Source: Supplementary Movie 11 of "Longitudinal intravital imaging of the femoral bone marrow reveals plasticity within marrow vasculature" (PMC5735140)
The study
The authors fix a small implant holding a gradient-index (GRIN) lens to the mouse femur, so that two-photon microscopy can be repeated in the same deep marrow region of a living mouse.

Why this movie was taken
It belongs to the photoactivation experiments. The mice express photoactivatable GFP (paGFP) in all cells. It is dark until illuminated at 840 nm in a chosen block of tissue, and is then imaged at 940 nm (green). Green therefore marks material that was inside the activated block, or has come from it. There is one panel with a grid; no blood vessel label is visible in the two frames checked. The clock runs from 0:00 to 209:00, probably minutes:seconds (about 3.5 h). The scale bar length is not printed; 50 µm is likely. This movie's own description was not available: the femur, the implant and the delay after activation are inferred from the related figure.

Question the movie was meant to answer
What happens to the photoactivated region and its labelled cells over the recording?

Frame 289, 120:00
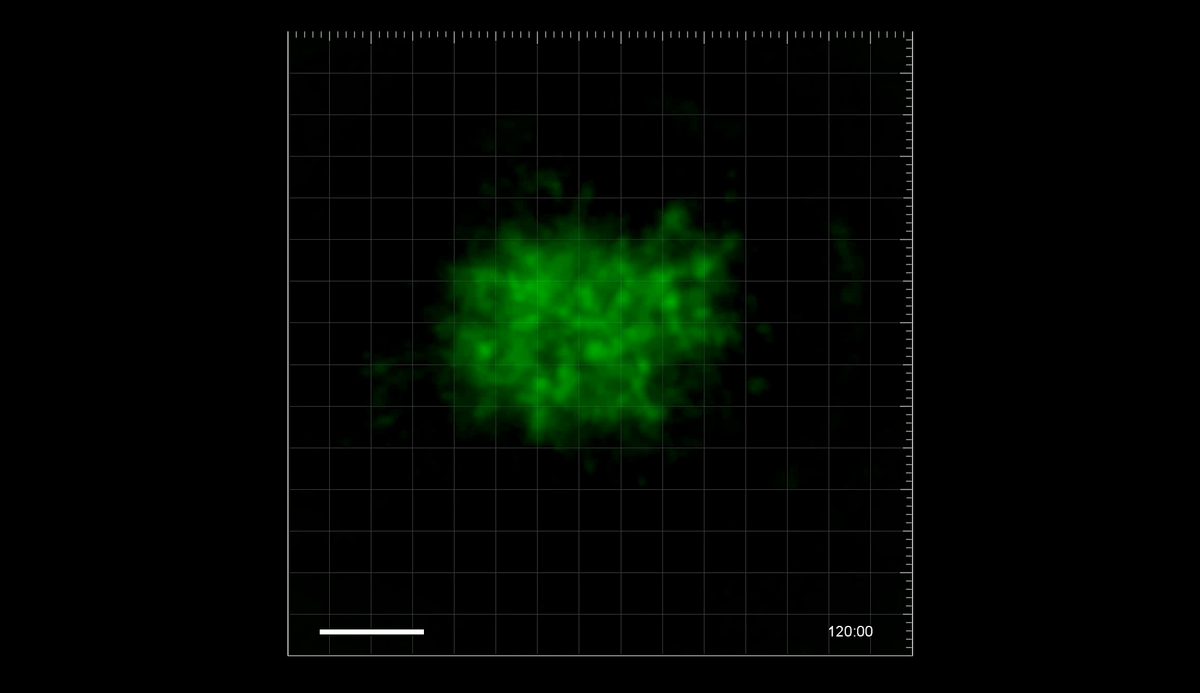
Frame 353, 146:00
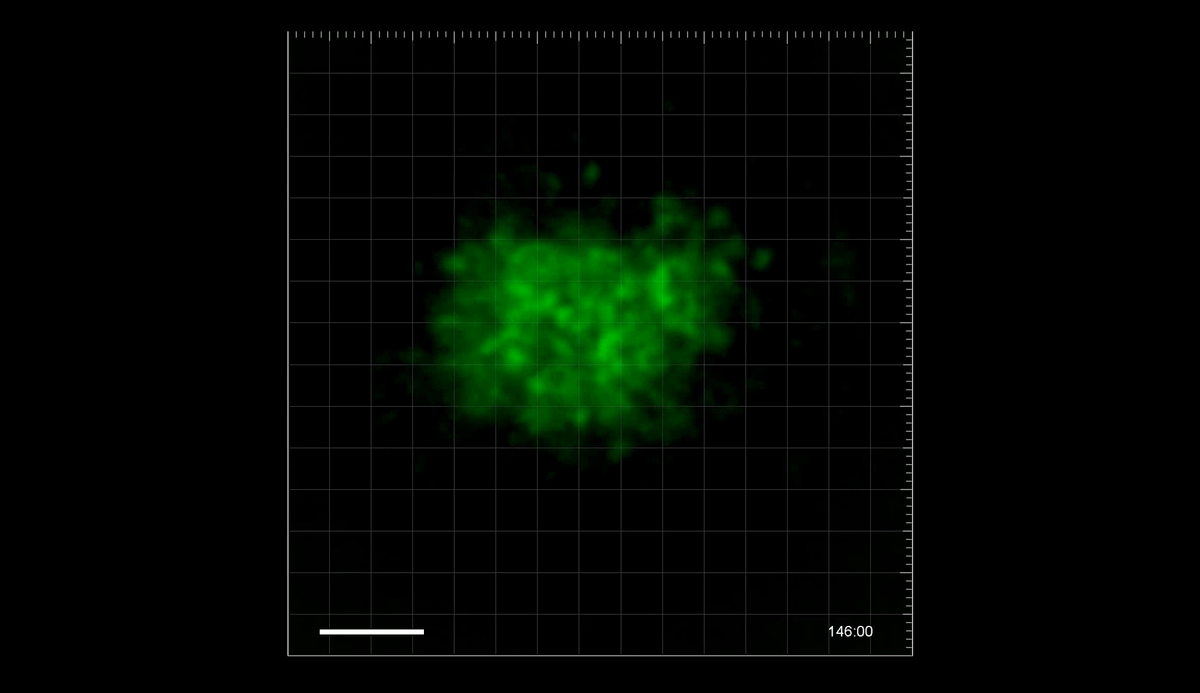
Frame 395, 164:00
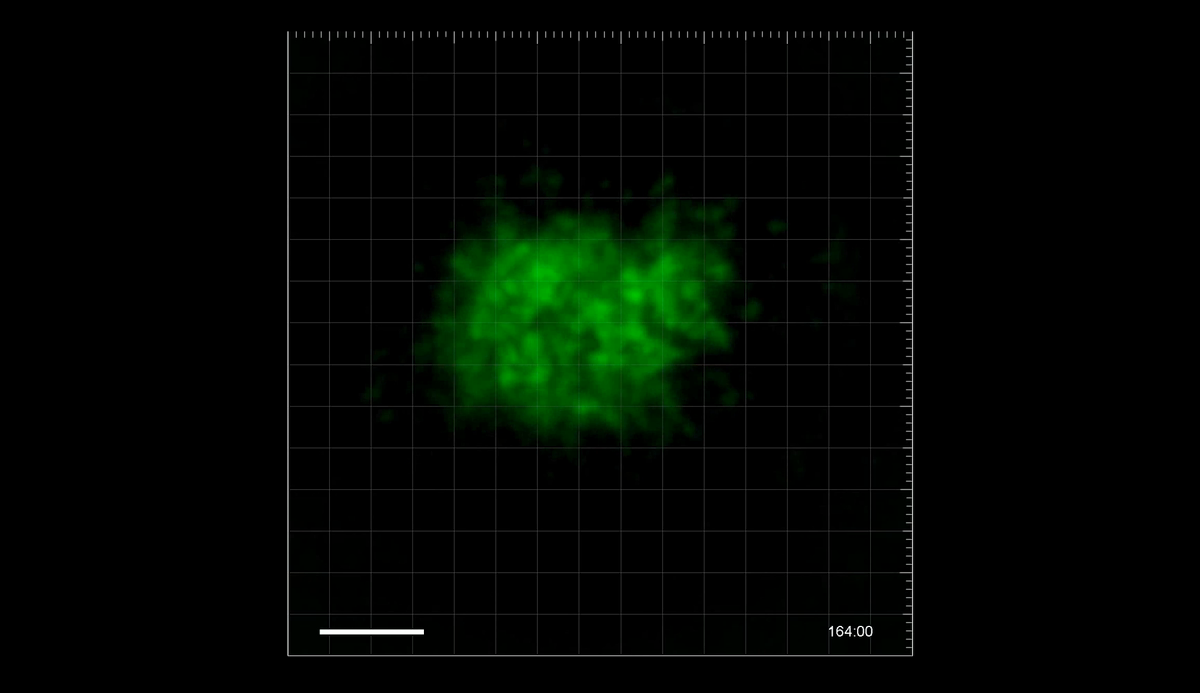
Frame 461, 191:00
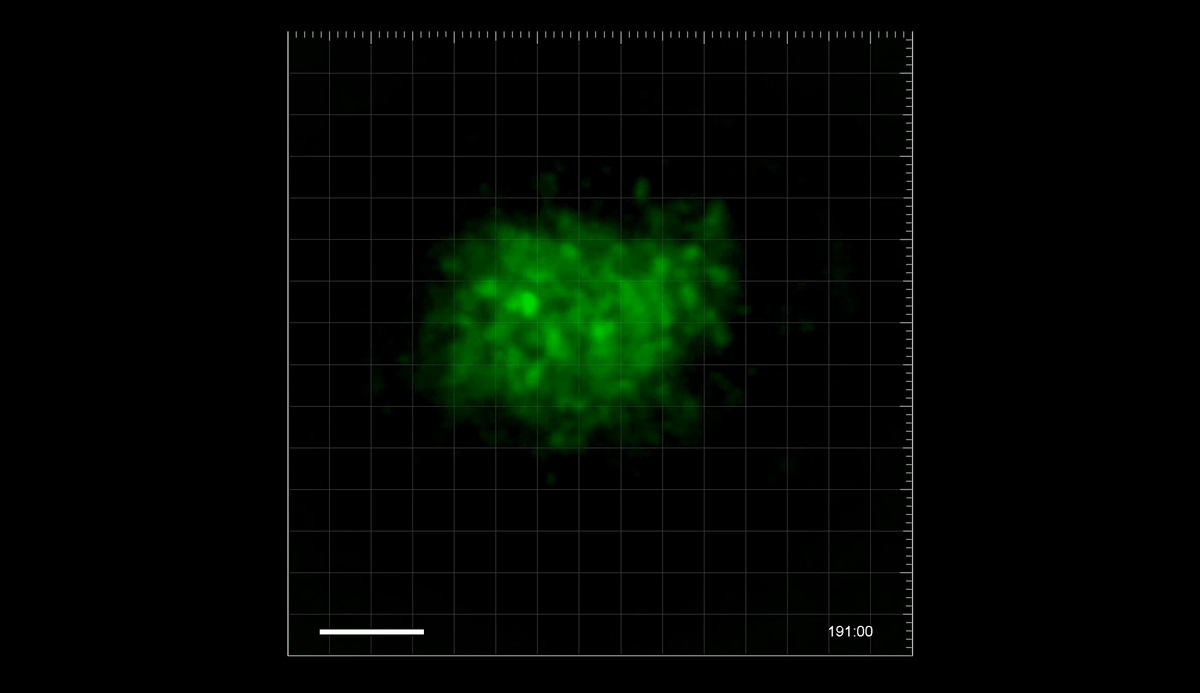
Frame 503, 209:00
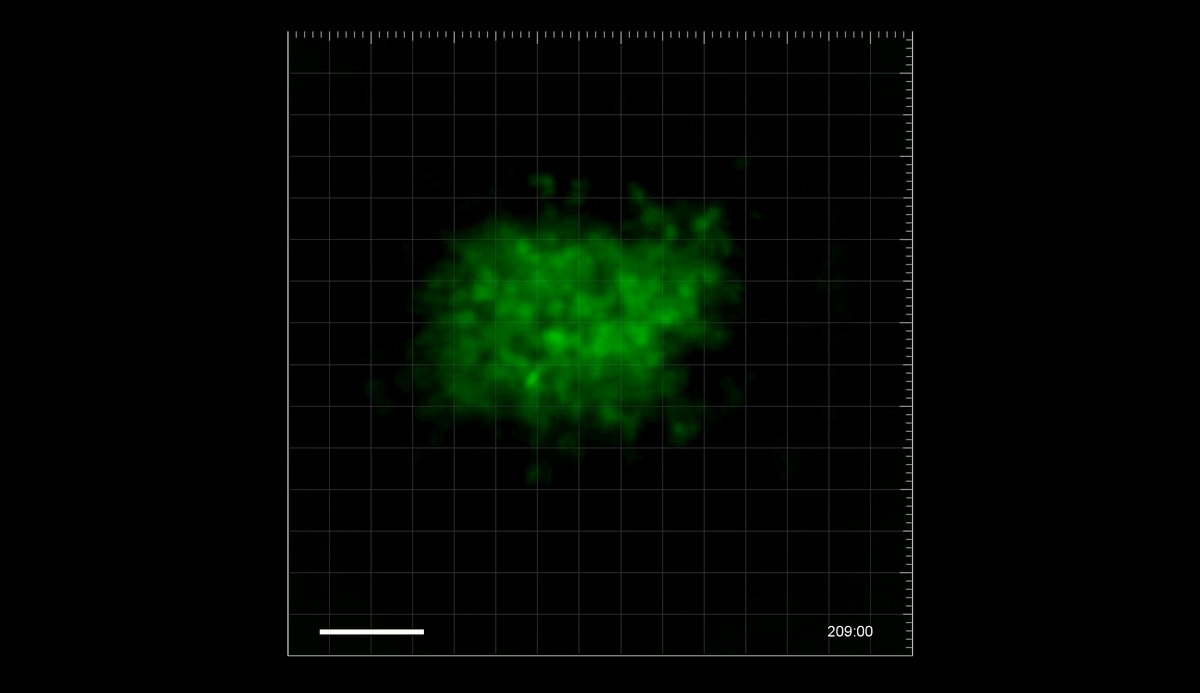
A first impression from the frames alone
A labelled cell waits, jumps onto a vessel, dims and disappears. Seen: a body separates at 142:00-146:00, creeps for about 15 min, moves about 12 µm between 161:00 and 162:00, dims, then remains near the landing site until 168:00 and is gone at 169:00. Known: marrow leukocytes leave through sinusoids. Inference: this may be one entry into a vessel. The pause of several minutes after landing is notable, because a cell free in flowing blood should vanish at once. It may be adhering to or crossing the wall, or sitting in stagnant flow. Dimming on landing could be flattening or a depth change.

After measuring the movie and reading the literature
Cell entering marrow vessel, already circled by authors
One green-labelled bone marrow cell waits beside a vessel for about 16 minutes, steps over it within a minute, dims, stays about 7 minutes and vanishes; the authors already circle this very cell as entering the blood, though the flat movie cannot show that it is inside.

Two things cannot be tested here: the depth of the cell and the flow of blood. One test came out against entry: the vessel label does not dip where the cell lands. The account below rests on one cell in one recording.

What is seen. A labelled cell comes off the upper right corner of the activated block at about 144-146 min. For some 16 minutes it barely moves, in a gap without green. Between 161 and 162 min it steps 10.7 µm up and to the right, loses about half its displayed signal at once and most of the rest a minute later, stays within about 2 µm per minute until 168 min, and is gone at 169 min. The block moved 0.15 µm during the step and the vessel label no more than 0.3 µm, so this is not drift. No other spot in that neighbourhood held still for so long. The first reader's description holds.

What it means. This movie carries no vessel label. Movie 10 does, and it is the same recording: its green panel matches minute by minute, correlation 0.98-0.99 (lower only where the authors' circle is drawn), starting at 120 min. There the gap is dark and the landing site lies on a Qdot-filled vessel; displayed red at the cell rises from 40 to 161 in the step. The cell is therefore over the vessel in projection. Inside is an inference. Axial resolution is 7-8 µm. Removing 20-40% of the red by computer at that spot gives a clear fall in the centre-to-ring ratio, and the real cell gives none; a small cell in a thick vessel could escape this. The drop in both signal and footprint does not support simple flattening, but the display clips dim pixels. I put entry at about 55%, passing above or below at about 32%. The stay need not mean stagnant flow: a cell held in or on the wall would look the same. A second spot, over the upper vessel, also stayed 7 minutes, 1 of 10 tracks there, but was not seen to enter.

What was known. The Movie 10 description says one motile cell entering the blood vessel system is circled; the circle covers this cell. Figure 7c arrows it from +140 to +161 min. The event is thus the authors' own example. They do not describe the 7-minute stay or the dimming. Brief retention of immature B cells in marrow sinusoids is already described (PMC2823786), though this cell's type is unknown. What is left as new is a detail of one cell, which the authors' z-stacks at 161-169 min could settle.

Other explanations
(1) The cell passes above or below the vessel and leaves the imaged depth: about 32%. For: dimming, shrinkage, projection, no loss of red. Against: the stated stack is 66-70 µm deep, and the loss followed seven steady minutes. (2) The cell spreads on the outer wall and falls below the display cut: about 9%. For: dimming, no loss of red. Against: footprint shrank. (3) A different cell at the landing site: about 3%. For: one-minute sampling. Against: the gap cell vanishes in the frame the landing spot appears, and such spots are rare. (4) Drift or splice: under 1%. Stagnant flow rather than adhesion as the cause of the stay: a sub-question of entry, not testable, flow was not measured.

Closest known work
Nearest: PMC5735140 (source, opened), the same cell, circled and arrowed; left over are only the measured dwell and dimming of one cell. PMC2823786 (passages opened): immature B cells enter marrow sinusoids and are kept there briefly before joining the blood; same idea of a stay before release, but by antibody labelling and flow cytometry, not one imaged cell. PMC8202015 (passages opened): neutrophils in skull marrow imaged with dyed vessels, more in vessels after CXCL1 or AMD3100; in other vessels cells slide or crawl for minutes; drug-mobilised, not paGFP. PMC12625855 (passages opened): marrow vessel permeability and monocytic cell mobilisation by intravital imaging; no matching single-cell stay in the passages read. PMC6581778 (abstract only): lymphocytes crossing high endothelial venules, a different vessel.

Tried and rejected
Drift or field jump: rejected, with positive control, and vessel shift measured. Duplicate frames: 503 frames hold 214 distinct images, so the step is one real interval (clock). First tracking pass merged the cell with block and grid lines and was discarded, repeated with grid lines interpolated out. Red-shadow test: came out against a large Qdot displacement; control in a check (natural red minima were mostly shallow: 30 of 260 under 0.9, 8 under 0.8). Other green spots over the upper vessel: 10 tracks, 8 of one minute only, 1 lasting 7 minutes with net movement 1.8 µm; that detection did not remove grid lines, so the short tracks may be broken ones, and no entry was followed there. Independent repeat: none possible.

